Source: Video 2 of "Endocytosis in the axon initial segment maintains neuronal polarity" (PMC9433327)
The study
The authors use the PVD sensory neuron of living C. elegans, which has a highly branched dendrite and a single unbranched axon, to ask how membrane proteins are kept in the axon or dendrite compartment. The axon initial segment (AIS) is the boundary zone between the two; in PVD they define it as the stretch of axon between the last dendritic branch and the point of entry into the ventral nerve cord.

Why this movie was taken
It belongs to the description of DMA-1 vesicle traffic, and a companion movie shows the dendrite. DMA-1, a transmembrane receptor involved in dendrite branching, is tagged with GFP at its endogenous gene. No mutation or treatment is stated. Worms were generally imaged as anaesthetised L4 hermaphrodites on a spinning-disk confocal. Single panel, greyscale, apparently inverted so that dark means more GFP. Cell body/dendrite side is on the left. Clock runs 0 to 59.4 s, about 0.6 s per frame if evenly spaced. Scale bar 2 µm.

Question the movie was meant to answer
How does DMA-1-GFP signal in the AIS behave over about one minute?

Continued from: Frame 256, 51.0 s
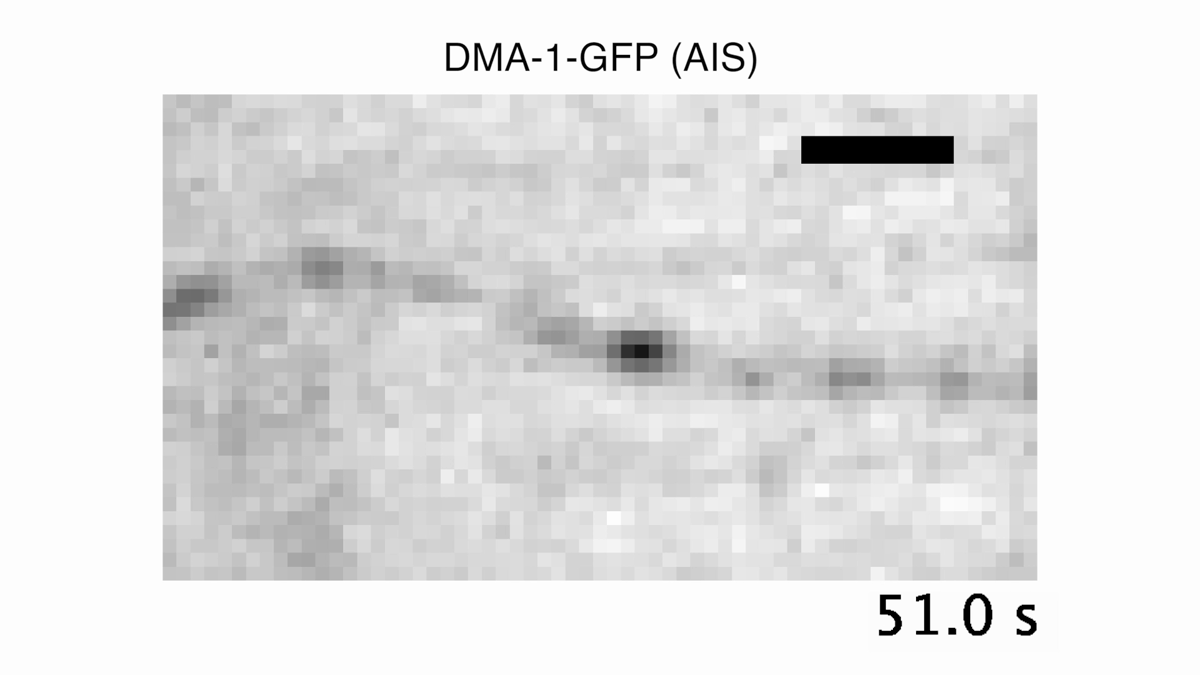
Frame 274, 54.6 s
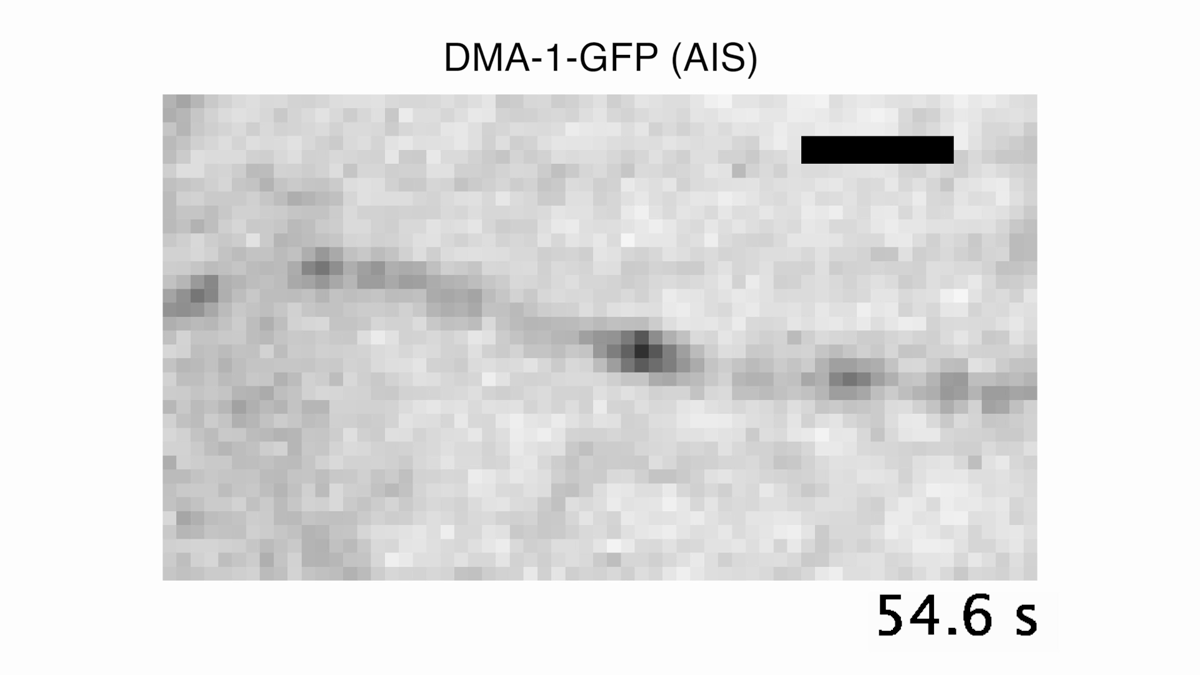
The AIS still holds its DMA-1 at fixed sites through 54.6 s: the three strong puncta and the distal spot keep their positions to within about one pixel (0.2 µm), and none makes a run. The second punctum strengthens at 52.2 s and varies afterwards without shifting, while the edge punctum is compact early and weaker by 54.6 s. No spot passes between them.

Receptor signal between the second and strongest puncta separates into patches at 52.8 s and forms a nearly continuous band by 54.6 s, with no patch advancing to fill it. This again fits a dim pool along the shaft, probably partly surface receptor, seen through noise.

A faint spot about 0.5 µm beyond the farthest patch is distinct at 54.6 s, but that stretch already carried signal, so it is not evidence of an arriving carrier. Nearly a minute of fixed sites favours long-lived anchoring, yet surface clusters and tethered endosomes remain unresolved; selective labelling of surface receptor could separate them.

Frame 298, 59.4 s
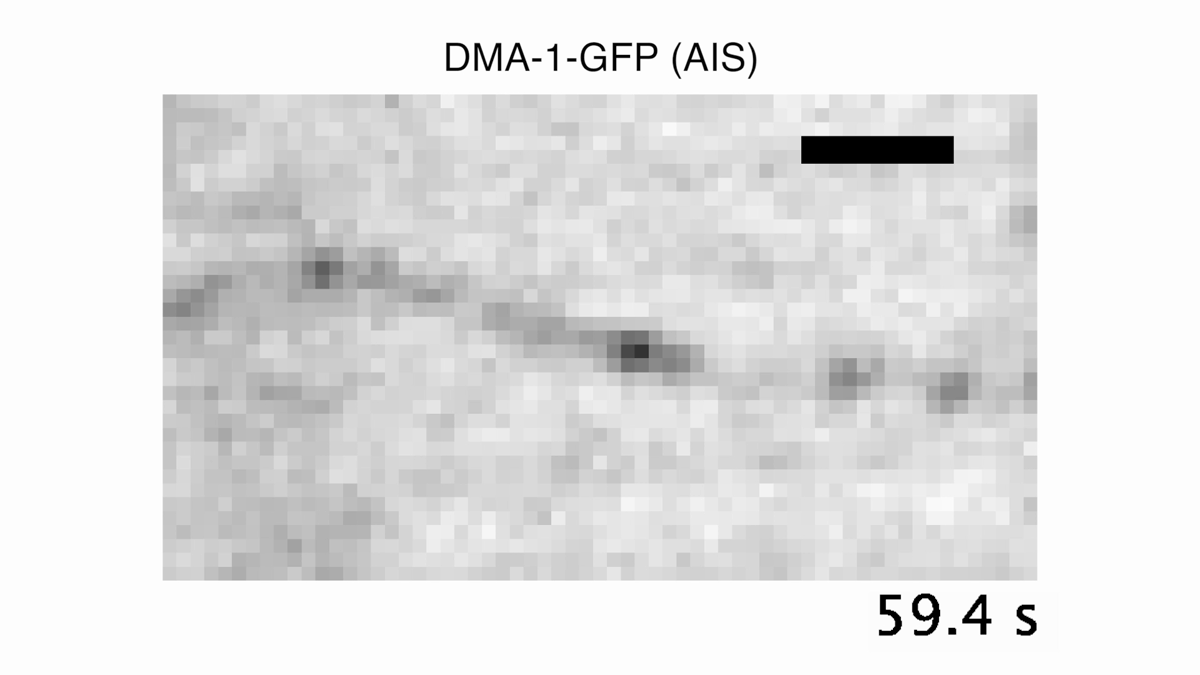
The AIS ends the minute still holding DMA-1 at fixed sites: from 54.6 to 59.4 s the three strong puncta and the distal spot stay within about 0.2 µm of their positions, with no run toward the cell body or the distal axon. The edge punctum is weak and spread by 59.4 s while the second is compact, but no spot passes between them. The distal spot dims from 55.8 s and is clearer again at 59.4 s. The weak patch about 1.6 µm beyond the strongest punctum fades further and is barely detectable by 59.4 s, without anything seen leaving it. The faint spot beyond the farthest patch does not persist, so no carrier arrived there.

Such stability argues against frequent motor-driven passage of visible carriers through the AIS. The receptor probably sits in tethered endosomes or anchored surface clusters. Long-lived clathrin sites also remain possible: in cultured mammalian neurons, coated pits near the AIS are reported to stall as long-lived structures in gaps of the membrane skeleton [PMC12893284]. If receptor is internalized here, that could limit its leakage into the axon, but this movie shows retention in place, not uptake. Very dim vesicles or surface diffusion could still escape detection.

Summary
PVD must keep the dendritic receptor DMA-1 out of its axon, and the AIS is where misrouted vesicles or receptor diffusing in the membrane could leak through. In this movie the AIS retains DMA-1 in place. At 0.0 s the receptor sits in three strong puncta and weaker spots farther along the axon, with faint, patchy signal between them. Through 59.4 s the main puncta and the distal spot stay within about 0.2 µm of their starting sites, and none makes a run.

Their strength does change. The second punctum falls to about half its starting signal by 30 s and stays there; the edge punctum is steady for 40 s and then loses about a third; the distal spot loses about a third overall. The strongest punctum loses less than a fifth. Shorter swings, such as the second punctum's dip at 48.6 s, are mostly frame noise. A possible retrieval carrier at 25.2 s is gone by 26.4 s, and a possible creeping patch stops advancing by 31.2 s. Long-lived surface clusters, tethered endosomes or stable clathrin sites would all fit this immobility, and the movie alone cannot separate them.

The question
DMA-1-GFP in the AIS is mostly immobile for a minute: it forms discrete, persistent puncta that lose signal unequally but do not travel. The movie answers this clearly for the bright puncta, which keep their sites at 0.0, 10.2, 21.6, 38.4 and 59.4 s. A vesicle moving at a typical 0.5–2 µm/s would have left this short segment. The companion dendrite movie shows DMA-1 vesicles that do run, one at roughly 1–2 µm/s, so the immobility is not a general property of DMA-1 vesicles.

It answers only partly for the faint pool. A steadily running carrier with about a quarter of the strength of the farthest patch should have been noticeable, and none was; dimmer or stop-and-go carriers and surface diffusion could still escape. The movie does not show why the receptor stays put, or whether it is internalized. The study's supplement reports that losing the clathrin adaptor gene apa-2 turns punctate DMA-1 diffuse, which favours endocytic structures for the puncta, but this comes from other animals.

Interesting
First, the sites fade unequally and at different times: the second punctum mainly before 30 s, the edge punctum after 41 s, the strongest and the farthest patch hardly at all. The puncta do not broaden, and the axon around the second punctum does not gain what it loses. Uniform bleaching or defocus therefore fits poorly; unresolved removal of receptor, or bleaching with unequal replacement, would fit. Confidence is moderate that the difference is real, low for its cause. Bleaching recovery at single puncta, and the same imaging with endocytosis blocked, would test it.

Second, the faint signal is itself organised around weak sites that keep their places, with neighbouring sites about 0.7–1.8 µm apart. It does not fall steadily along the AIS: the stretch between the edge and second puncta is among the dimmest. Preset anchoring or endocytic sites could cause this, perhaps gaps in the spectrin skeleton like those reported around coated pits in mammalian axons [PMC12893284], but with so few sites chance is possible, so confidence is low. Spacing across many worms, with clathrin and spectrin markers, would test it.

Third, the weak patch about 1.6 µm beyond the strongest punctum is visible at 38.4 s but barely detectable at 59.4 s, while neighbouring spots remain. Internalization, local dispersal or bleaching could explain this; confidence is low. Longer imaging with clathrin and early-endosome markers, plus a pH-sensitive tag on the extracellular side of DMA-1, would help.

